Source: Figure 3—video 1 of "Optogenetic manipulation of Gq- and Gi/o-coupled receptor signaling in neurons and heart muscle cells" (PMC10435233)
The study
The authors express light-sensitive animal rhodopsins that couple to G proteins in hindbrain reticulospinal V2a neurons or heart muscle cells of zebrafish larvae, and test what light stimulation does to these cells.

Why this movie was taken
It tests SpiRh1, a Gq-coupled jumping spider rhodopsin, in V2a neurons. A 3-day-old larva embedded in agarose expresses both SpiRh1 and the calcium sensor GCaMP6s (shown in grey, brighter when calcium rises) through the vsx2:GAL4FF driver. The same 470–495 nm light both stimulates SpiRh1 and excites GCaMP6s (emission 510–550 nm), so there is no recording before stimulation. The blue box labelled 470–495 nm marks the light being on. Single panel; the clock at the top runs from 0 to 10.810 s. The methods give a camera rate of 9 frames per second, and analyse a bright region running from hindbrain to spinal cord. No scale bar; the orientation of the larva is not stated.

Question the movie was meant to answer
Does the GCaMP6s signal in SpiRh1-expressing V2a neurons change during illumination, and if so when and where?

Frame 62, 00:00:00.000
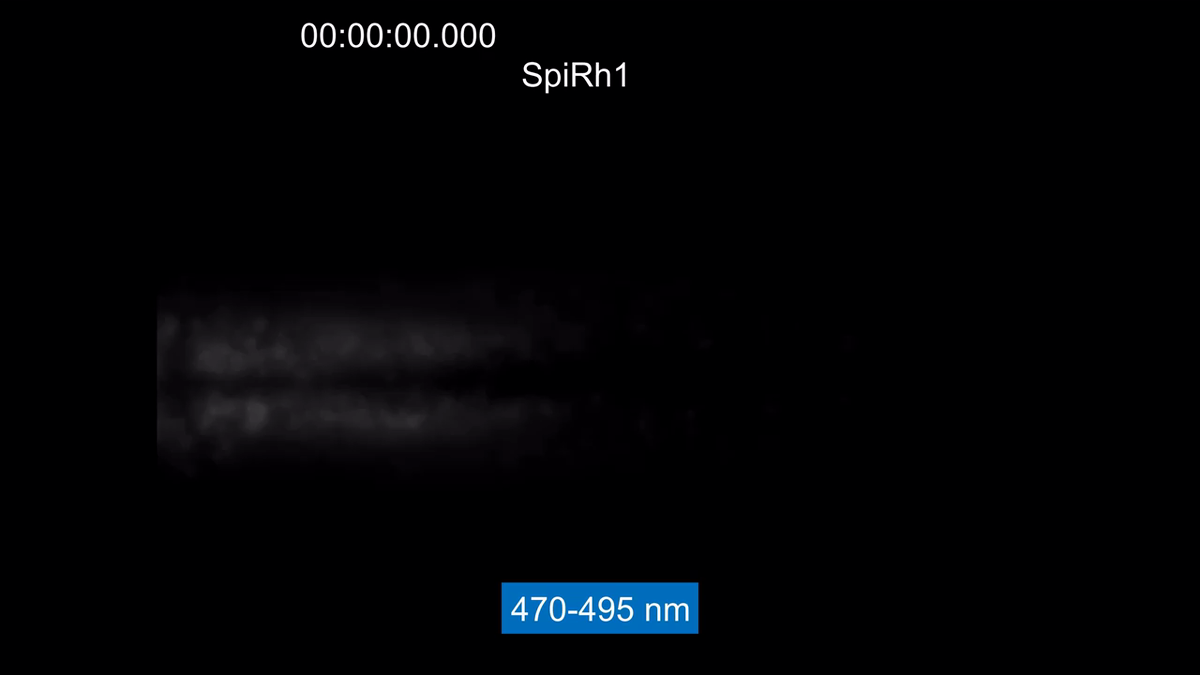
V2a neurons are excitatory interneurons that express vsx2. In the zebrafish hindbrain, reticulospinal V2a cells send descending axons to spinal circuits, and in other work their activation drives swimming. Here they form two columns flanking a dark midline, with a few rounded patches that are probably cell bodies or small clusters. The GCaMP6s signal is stronger and broader at one end and fades along the body axis, so that end is probably hindbrain and the faint end spinal cord; the fading could reflect fewer expressing cells, less sensor or deeper tissue.

The experiment asks whether SpiRh1 can raise calcium in these cells. Light-activated SpiRh1 should engage Gq, which activates phospholipase Cβ to make IP3 and diacylglycerol. IP3 releases calcium from the endoplasmic reticulum, and downstream channel changes may depolarise the cell and admit more calcium through voltage-gated channels.

At clock zero the GCaMP6s signal is low on both sides, consistent with calcium near rest. The light is already on, but a Gq cascade and GCaMP6s usually need longer than one camera frame (about 0.1 s) to respond, so this is probably close to baseline. Uneven brightness between cells may reflect sensor expression as much as calcium.

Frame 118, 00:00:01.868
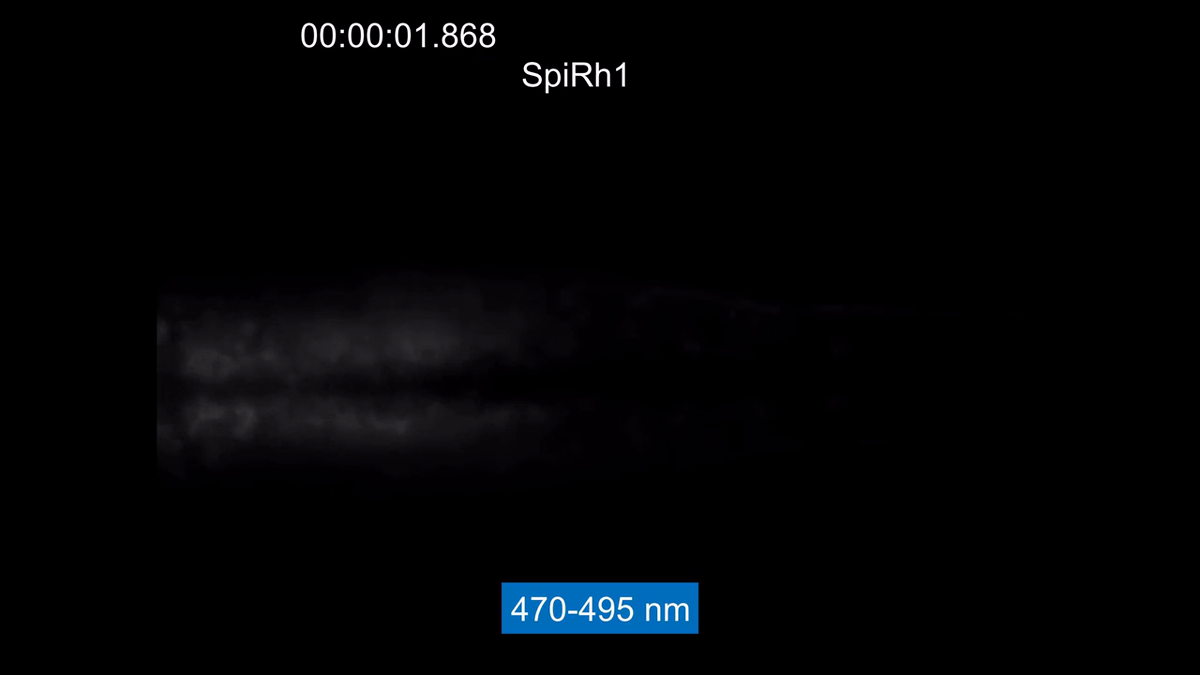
The V2a neurons hold calcium near its starting level for about 1.8 s of light, then show the first sign of a response at 1.868 s. The larva shifts slightly and both columns smear at about 0.13 s, perhaps a flinch at light onset or settling in the agarose, and then it stays still. The hindbrain signal sinks by roughly 5–10% up to 1.8 s, probably from sensor bleaching. At 1.868 s GCaMP6s steps up in a patch of one hindbrain column, at its tailward end, and spreads laterally; a few somata on the same side of the presumed spinal cord also become brighter. The opposite column does not change.

The cells do not move between these two exposures, so a focus shift is an unlikely cause and a real calcium rise on one side is favoured. The delay fits a Gq cascade, which must build up IP3 before stores release calcium or the cells reach firing threshold. A faint line along the same side could be a descending axon filling with calcium, or the tissue edge catching scattered light. Spontaneous activity is not excluded.

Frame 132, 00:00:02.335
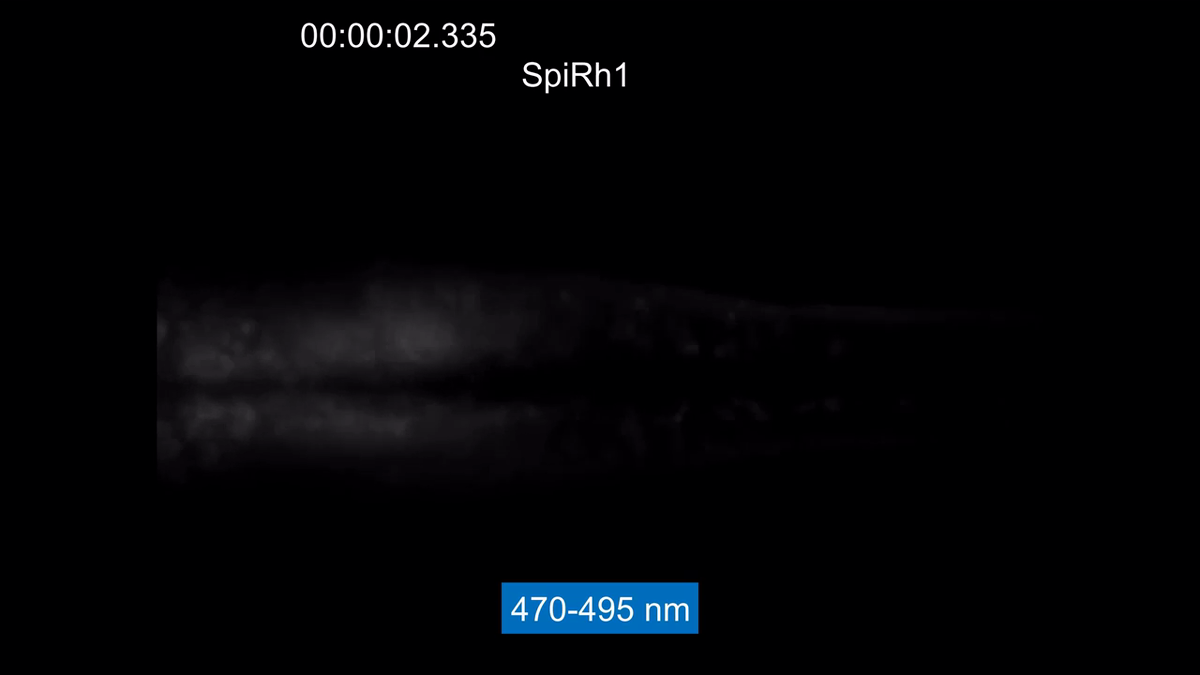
The V2a neurons now show a much clearer calcium rise, supporting the onset seen at 1.868 s. GCaMP6s in the responding hindbrain patch creeps up until about 2.2 s, then climbs by roughly a third in about 0.1 s, most strongly at its tailward end. The opposite hindbrain column rises less, by about a seventh. This slow start and faster rise would fit SpiRh1–Gq signalling bringing cells to a store-release or firing threshold; the side difference could reflect unequal expression, excitability or illumination.

The larva jerks slightly as the steep rise begins: at 2.236 s cells on both sides move a little toward the head, and by 2.335 s they have mostly slid back. The jerk follows the first brightening, as expected if V2a firing had recruited motor circuits, but it also means that focus may add to the step.

Farther along the presumed spinal cord, small spots and short processes emerge on both sides, probably V2a cell bodies and neurites. Their own SpiRh1 could drive them, or descending hindbrain input could recruit them; this movie cannot separate the two. The lateral line also extends tailward, but it follows the narrowing body outline, so scattered light remains as plausible as an axon tract.

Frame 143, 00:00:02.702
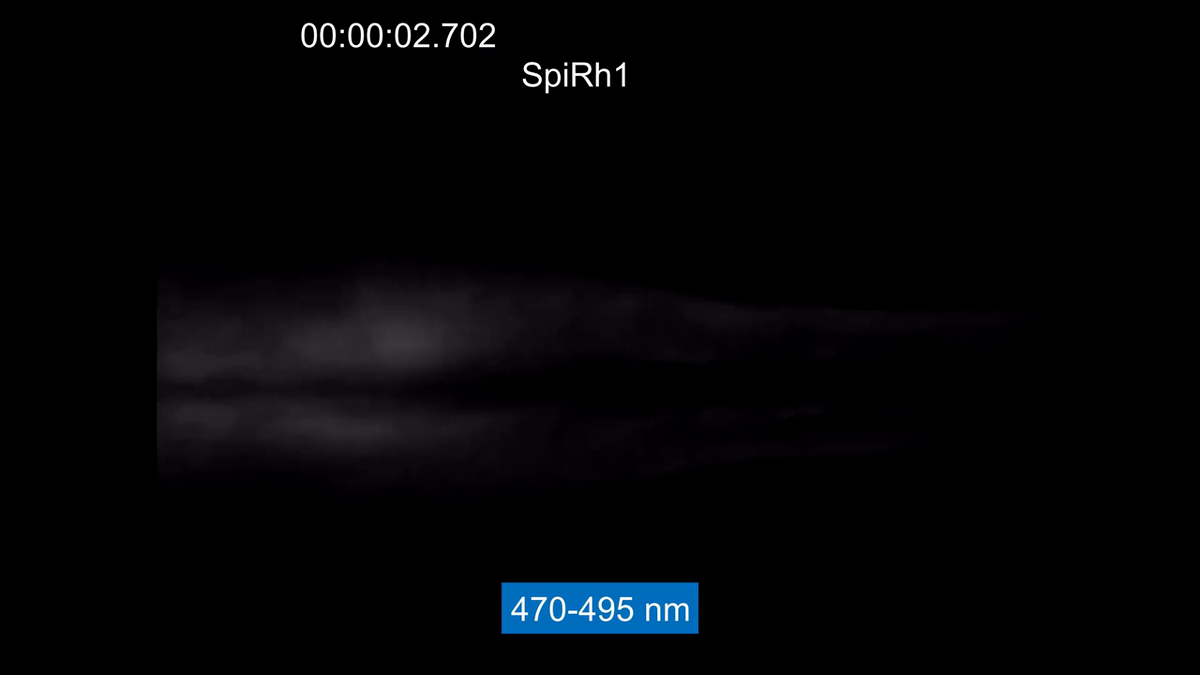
The V2a neurons hold calcium near its recently raised level for about 0.3 s, as the GCaMP6s patch in the brighter hindbrain column stays almost constant until 2.669 s. The larva then probably twitches, more strongly than the small jerk at 2.24 s: by 2.702 s, hindbrain cell bodies on both sides smear along the body axis, the bright patch shifts toward the head, and the spinal spots lose their definition together. Calcium dynamics alone would not displace or blur cells on both sides within about one camera frame.

In other work, reticulospinal V2a activity drives swimming (PMC10435232, PMC10545542), so SpiRh1-driven firing may have recruited spinal motor circuits and made trunk muscle contract against the agarose. In a separate recording from this study, a larva with SpiRh1 began beating its tail about 1.8 s after its light came on, so a movement at this delay is plausible as a response. A spontaneous movement could look the same. The patch looks slightly brighter despite the blur, so a further calcium rise is possible but uncertain.

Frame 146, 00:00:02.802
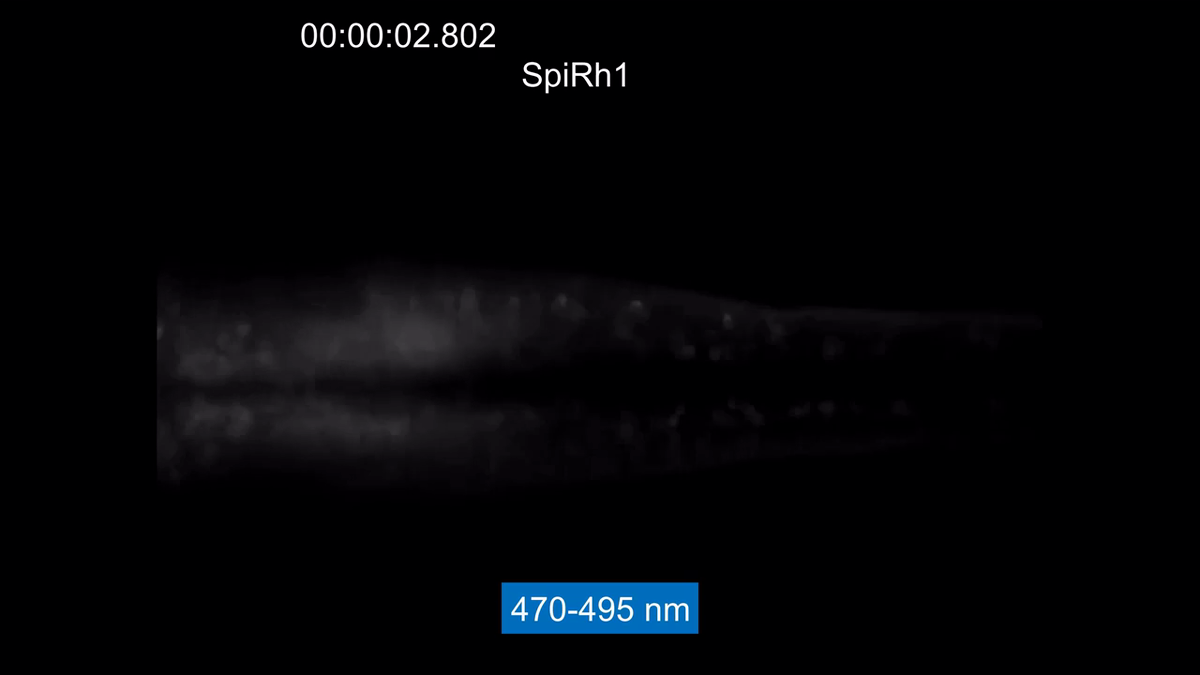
The larva comes briefly back near its earlier position after the twitch, and the V2a neurons appear with more calcium than before it. They stay smeared through 2.769 s; by 2.802 s, hindbrain cell bodies and spinal spots sharpen together on both sides, and the bright hindbrain patch moves back toward the tail. This quick recovery makes steady stage drift unlikely and favours a short twitch. GCaMP6s usually loses signal over several hundred milliseconds or more, so the cells' rapid loss and return is not a calcium cycle.

The GCaMP6s signal of the brighter hindbrain column is now about a fifth above its level just before the twitch, the opposite column about a tenth, and the signal along the presumed spinal cord has roughly doubled on both sides. The cells lie close to where they were, so added calcium during the movement is the likelier reading, as expected if V2a cells fired with the motor burst. A small roll bringing more somata into focus could add to it, especially in the spinal cord. The line along the margin returns with focus on the body outline, which slightly favours scattered light over an axon filling with calcium.

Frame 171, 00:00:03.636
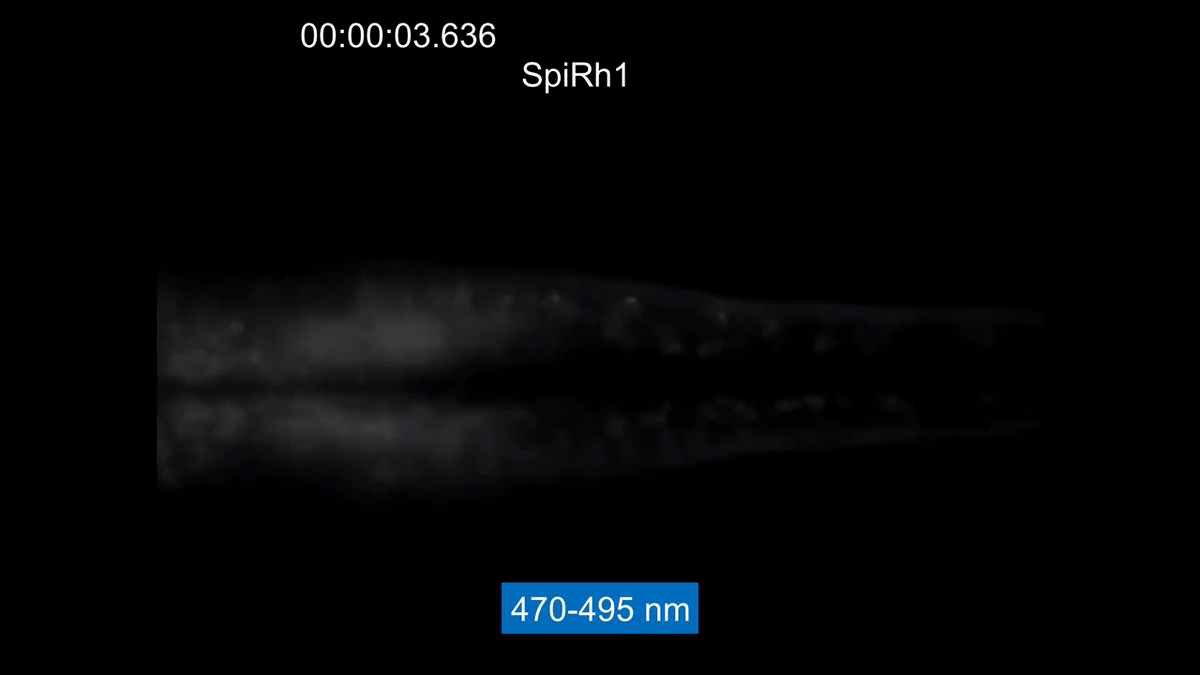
The V2a neurons on the previously dimmer side now raise their calcium, so the response becomes bilateral. Until 3.370 s the larva only creeps tailward; the bright hindbrain patch fades by about a tenth and the spinal somata on its side by about a fifth, while the opposite column holds or gains slightly. From about 3.40 s the larva twitches again: cells on both sides soften, sharpen near their old places at 3.54 s, then by 3.636 s shift toward the head and to one side. A second abrupt movement under continuous light would fit repeated recruitment of spinal motor circuits by SpiRh1-driven V2a firing, but spontaneous struggling remains possible.

During this sequence the opposite hindbrain column brightens by about 40% over several exposures, more than the first patch does. About half of that gain is already present at 3.54 s, when the cells lie almost where they were before the twitch, so a body roll alone is unlikely and a calcium rise is favoured. The later sideways shift may add to it. The body outline on that side also brightens toward the tail, mirroring the other side's line, which further favours scattered light at the tissue edge over axonal calcium.

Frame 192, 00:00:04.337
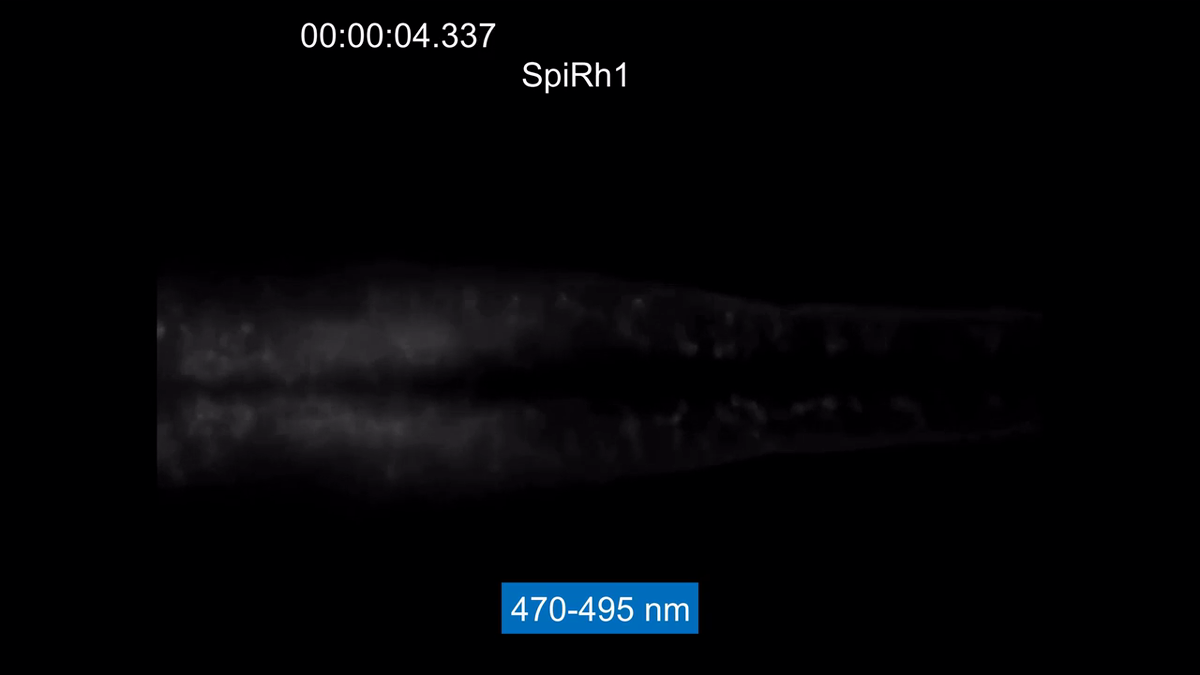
The V2a neurons reach a first calcium peak on both sides near 3.8–4.0 s and then begin to lower it as the larva settles from the second twitch. By 3.77 s the body has slid most of the way back toward the tail, so the trunk muscles have probably relaxed. Spinal somata on both sides sharpen and the signal along the cord gains another fifth to a third after 3.64 s, while the hindbrain columns gain only a few percent.

The opposite hindbrain column keeps its added glow once the cells are back in place, which supports a true bilateral calcium rise, although a small lasting sideways shift of the trunk is not excluded. From about 4.0 s GCaMP6s falls together in both hindbrain columns and the cord, by roughly an eighth in the columns by 4.337 s.

The dimming continues while the somata stay resolved, which fits calcium being pumped out or back into stores and GCaMP6s slowly releasing it. Because the light is still on, a true fall would mean that this part of the response is transient, perhaps through reduced firing, store depletion or receptor desensitisation. Sensor bleaching could also contribute.

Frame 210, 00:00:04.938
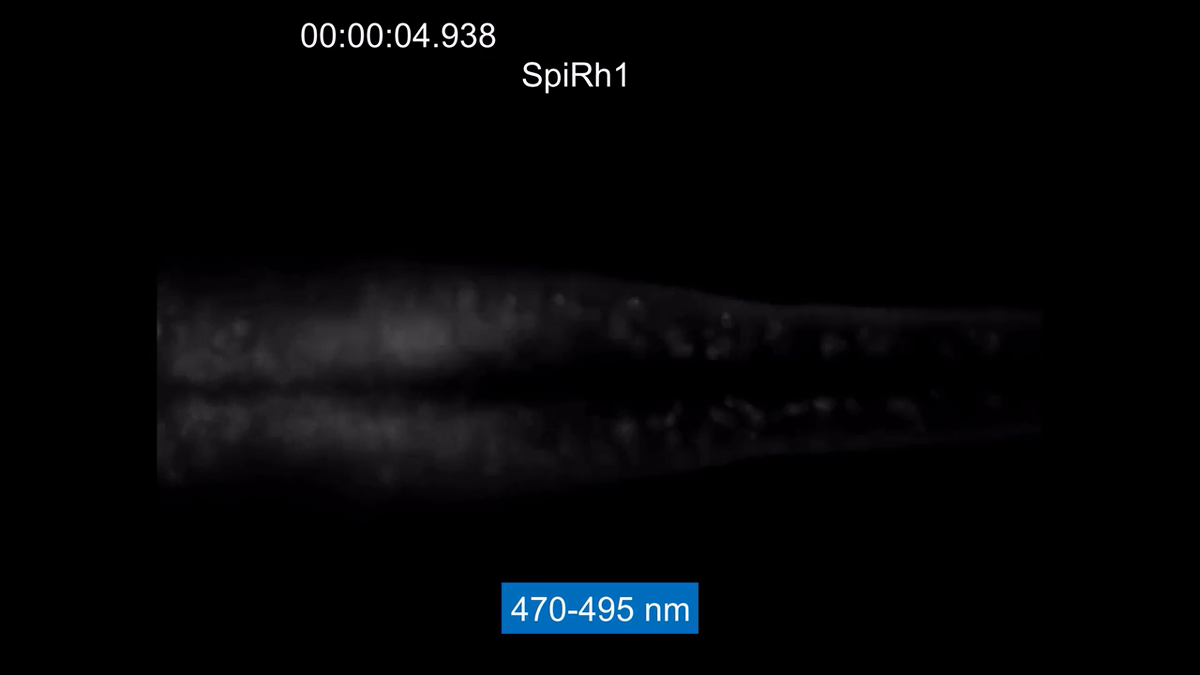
The V2a neurons begin a second calcium rise, so the decline reported at 4.337 s was a partial lull. GCaMP6s keeps easing until about 4.67 s, still well above its starting level on both sides. Cells soften slightly from about 4.57 s and shift a little toward the head at 4.70 s, so the larva twitches at most weakly. Over the next 0.2 s the hindbrain patch brightens by about a third, most strongly in a compact region at its tailward end, while the opposite column gains about a seventh.

Spinal somata brighten on both sides over the same exposures, nearly doubling the signal along one side of the cord and raising it by about half on the other, although they look rounder and softer, so a new focal plane may contribute. The patch climbs in steps over several exposures while the body hardly moves, which favours added calcium, perhaps from renewed firing or another IP3-driven store release under continuous SpiRh1 activation. The slight movement and the rise start together here, so their order cannot be told at this frame rate.

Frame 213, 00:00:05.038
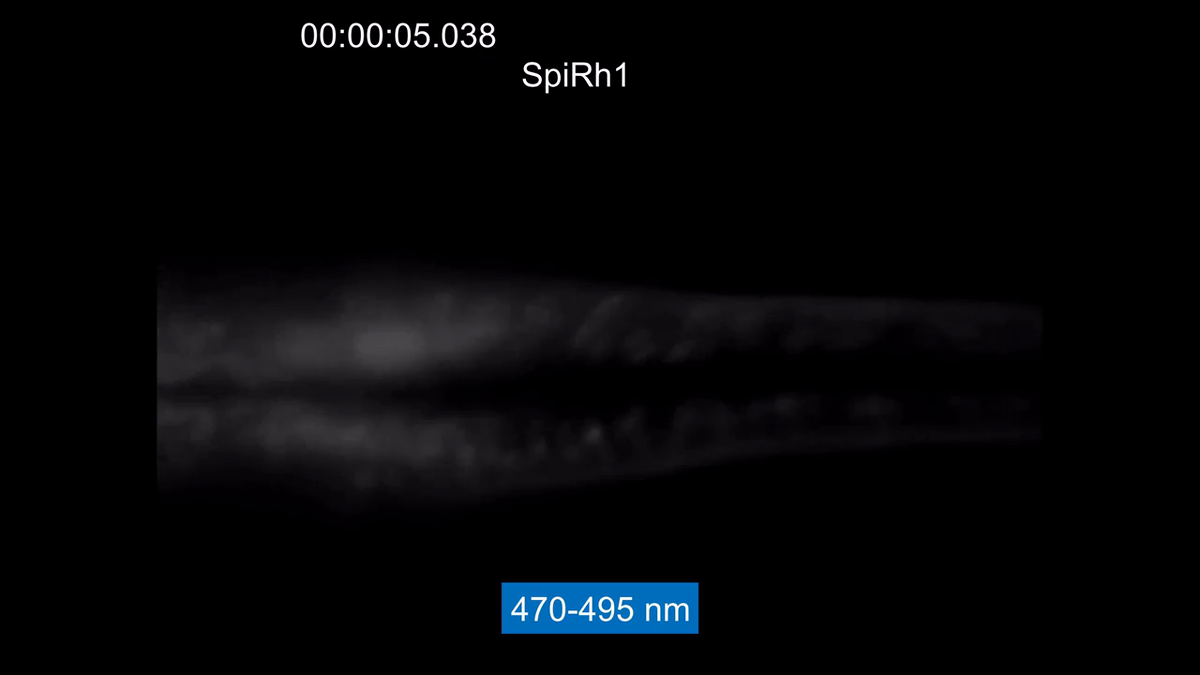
The larva twitches a fourth time, by far the most strongly so far, while the V2a neurons keep raising calcium. The cells look unchanged through 5.005 s, likely because the display repeats one camera exposure, and then between two exposures the whole trunk jumps toward the head. Spinal somata on both sides move and smear together, leaving slanted streaks on the brighter side. GCaMP6s cannot lose calcium that fast, so the somata lose their outlines through movement and defocus rather than a fall in activity.

The hindbrain patch is slightly brighter despite the blur, and the smeared signal summed along the presumed spinal cord rises by about a quarter to a third on both sides, which fits the second calcium rise continuing, though new tissue in focus could contribute. In the opposite column, a row of small cells toward the spinal cord becomes easier to see, more likely from body tilt than from sudden activation. Rising V2a calcium just before this strong movement would fit V2a firing recruiting spinal motor circuits, but struggling remains possible.

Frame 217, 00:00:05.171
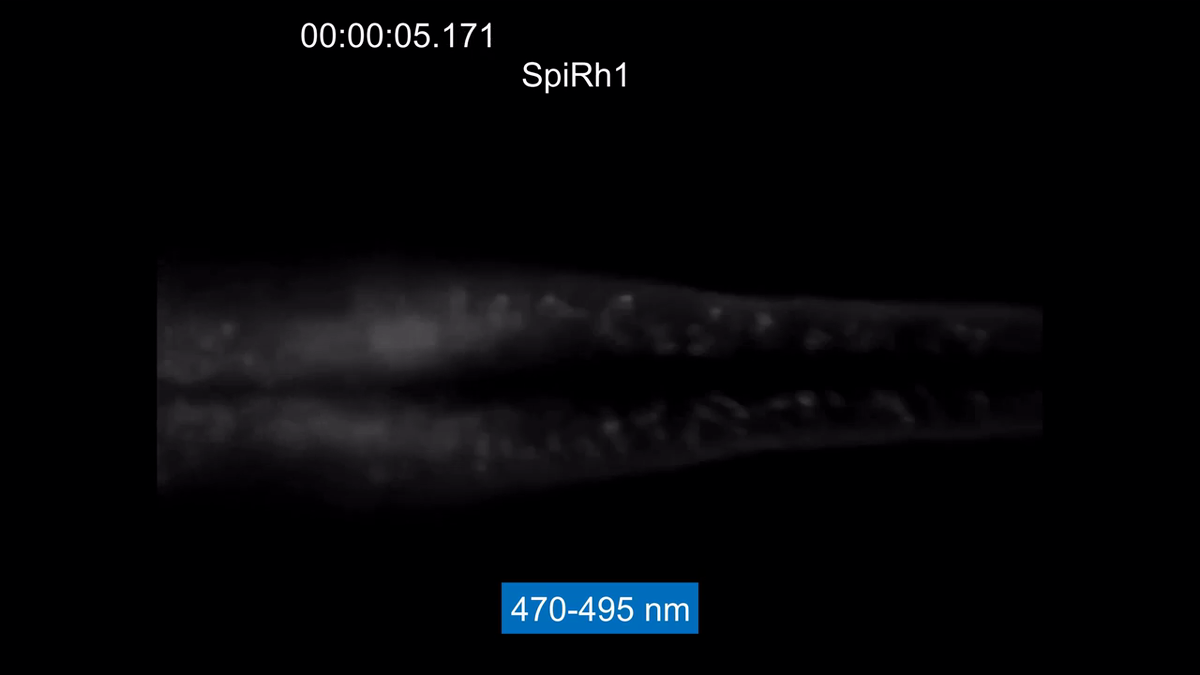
The V2a neurons bring their calcium to its peak while the larva rebounds from the fourth twitch. The cells stay smeared through 5.138 s, then by 5.171 s the hindbrain patch slides about half way back toward the tail and spinal somata on both sides reappear together. These somata are now a third to a half brighter than just before the twitch, and the signal summed along the cord is at its highest of the movie so far. Sharpening explains why they reappear, but added calcium probably explains why they return brighter; a new focal plane may contribute. Several cells on the dimmer side draw out into short curved streaks, probably somata moving during the exposure, although neurites coming into focus could look similar.

The patch keeps almost the same GCaMP6s brightness through the movement and its reversal, so its high signal does not depend on one body position. That strengthens the case for a real second calcium rise, now near a plateau. The opposite hindbrain column gains only slightly and is back at the level of its first peak near 4.0 s, so the second rise is uneven between sides.

